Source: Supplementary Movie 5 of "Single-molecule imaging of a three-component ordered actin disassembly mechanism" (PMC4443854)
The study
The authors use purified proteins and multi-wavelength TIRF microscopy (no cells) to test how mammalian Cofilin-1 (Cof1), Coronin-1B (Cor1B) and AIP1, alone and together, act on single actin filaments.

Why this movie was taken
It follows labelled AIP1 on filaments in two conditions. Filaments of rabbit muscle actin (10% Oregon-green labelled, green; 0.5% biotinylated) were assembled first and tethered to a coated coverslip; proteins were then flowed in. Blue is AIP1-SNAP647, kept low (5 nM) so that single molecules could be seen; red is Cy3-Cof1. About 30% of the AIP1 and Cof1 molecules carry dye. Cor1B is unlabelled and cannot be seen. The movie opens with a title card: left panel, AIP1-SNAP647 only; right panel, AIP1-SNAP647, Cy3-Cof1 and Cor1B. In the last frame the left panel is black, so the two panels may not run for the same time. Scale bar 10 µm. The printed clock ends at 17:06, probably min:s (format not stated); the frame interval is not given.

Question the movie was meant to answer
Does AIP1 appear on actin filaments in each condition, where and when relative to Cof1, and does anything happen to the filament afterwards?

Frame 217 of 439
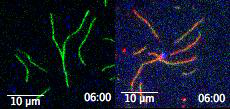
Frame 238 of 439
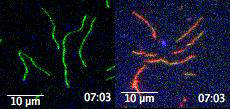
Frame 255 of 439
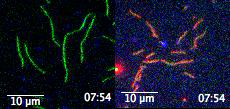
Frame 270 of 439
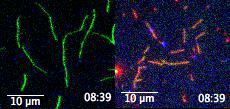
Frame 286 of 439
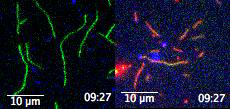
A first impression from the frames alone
Fragmentation pauses after near-complete Cof1 coating, then several filaments break within about 20 s. Seen: one likely break occurs during patchy coating (03:45), and another as coating becomes nearly continuous (05:36). Roughly two minutes without a secure new cut follow, then several filaments part at 07:33-07:51. Known: boundaries between bare and cofilin-decorated actin are favoured cofilin break sites, while saturated filaments can be stable. Inference: there may be two regimes, early boundary severing by Cof1 and later severing of saturated filaments that needs a slow step such as AIP1 build-up. A flow pulse, light damage or chance clustering could also explain the burst.

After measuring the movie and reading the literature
Coated filaments break late; pause-then-burst not established
In one small field, about three new breaks occur within about 20 seconds on cofilin-coated actin filaments, but one likely and one possible break fall inside the supposed two-minute pause, and the cluster of breaks is no tighter than chance would give.

First, what could not be tested: there is one field, no record of flow, and about 70% of the AIP1 carries no dye. Cut times were scored by eye.

Cofilin alone stabilises filaments that it coats heavily. The first reader saw early cuts, then two quiet minutes on coated filaments, then a burst, and proposed a later kind of severing that waits for AIP1.

The coating and late breaks are real. Cof1 signal rises about fivefold and is nearly level by 7:00. About three new cuts, of nine scored between 5:30 and 9:00, fall at 7:30-7:51: top-left and upper-right filaments and the tip of the lower one. Two other apparent breaks are old gaps opening.

The pause is less secure. At 5:57 an AIP1 spot lands on a crossing, and within about 25 s it has moved away, leaving a shorter filament end. This is a likely cut, although the spot may be an aggregate. In the middle-right filament a gap opens at about 6:03-6:30: 5 of 29 frames fall below threshold, against none in 12 control zones. But its signal recovers fully by 7:15-7:27, so I now call it possible only.

The result depends on these two. On six versions of the cut list the burst is never significant (p=0.15-0.81). The quiet interval is significant only on the two lists with no cut in the pause (p=0.013-0.015), and was chosen after looking. With eight or nine events the test is weak, so a two-stage process is not excluded; it is unsupported.

No AIP1 build-up appears before the burst: blue on filaments is flat and spot density is lowest at f225-254. Field shift is ruled out, but a bright particle entered at f252-255, so a brief flow pulse is not.

None of four other movies shows a pause and burst, though none is a full test. In Movie 3 the one Cof1+Cor1B panel stays whole and the three-protein panel is cut while patchy. The source paper already states that AIP1 fragments heavily coated filaments, shows cuts with AIP1 in Fig. 2, and reports no bursts. Fig. 1c and Supplementary Fig. 1 show a lag and one fast phase.

A side lead, that breaks fall where Cof1 filled in last, holds in three early windows (p=0.010-0.018) but not later ones (p=0.07, 0.40), on four filaments. I commit to random severing at about 65%.

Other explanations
1. Two regimes with a slow AIP1 step (about 15%). For: the 2 lists without mid-pause cuts; in Movie 3, the 1 Cof1+Cor1B panel is coated and stays essentially whole, while the 2 AIP1 panels fragment. Its measured length stays 136-153 px from 34 to 279 s; piece counts of 2-5 there include red blobs, and the printed labels contaminate the other panels. Against: mean blue on filaments is flat, 22-33 over f150-291; blue peaks per 1000 px are 2.1 (f195-224), 1.4 (f225-254), 3.0 (f255-269); 0 of the 2 kymographed burst cuts has a clear AIP1 peak. The later rise to 3.0 comes after the burst. Unlabelled AIP1 keeps this open.

2. Flow pulse or stage shift (about 5%). Shifts are 0.2 px or less in the three-protein panel over f245-261, but frame correlation drops to 0.80-0.83 at f252, f253 and f255, when a bright red blob enters. The blob shows that fluid or particles moved; a pulse is not excluded.

3. Light damage (about 5%). The AIP1-only panel shows no burst, but it has no Cy3, so Cy3-sensitised damage is untested.

4. Breaks where Cof1 filled in last (about 15%; can coexist with the best explanation). Over 4 filaments the mean early-red quantile at the cut is 0.17-0.20 in three early windows (p=0.010-0.018), but 0.29 (p=0.07) at f195-209 and 0.46 (p=0.40) at f205-215. Post hoc, n=4; one filament slid along its path and its cut is itself doubtful.

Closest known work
PMC4443854 (source, opened) is the nearest: same movie, and it already says AIP1 breaks heavily coated filaments. It gives no timing against saturation and says there were no bursts. After it, nothing established is left as new; only the fill-order lead remains.
PMC10638096 (review, opened in passages): filaments extensively decorated by cofilin alone do not sever; AIP1 and coronin overcome this. No pause seen in the passages read.
PMC4256095 (Nadkarni and Brieher 2014) and PMC3100394 (Suarez 2011): could not be opened; known here only by titles in that review, on Aip1 severing cofilin-saturated filaments and on severing at bare/decorated boundaries. Whether either has a pause is unchecked.
PMC7961102: abstract only, fast- and slow-severing boundaries.

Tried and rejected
- Repeated frames: none in the data part. Whole-field step: none.
- AIP1 build-up before the burst: not seen.
- Clustering beyond chance: burst not found on 6 lists; quiet gap found on 2 of 6.
- Bare patch just before the cut: not found, red fraction at quantiles 0.44-0.84.
- Fill-order effect: early windows for, late windows against.
- Middle-right gap as a certain cut: withdrawn after its recovery was measured.
- Lower-joint gap as a cut: rejected.
- Movie 2 object counts: lag then fast loss, cannot be tied to coating.
- Movie 3 piece counts: spoiled by labels and red blobs except as a rough length for Cof1+Cor1B.

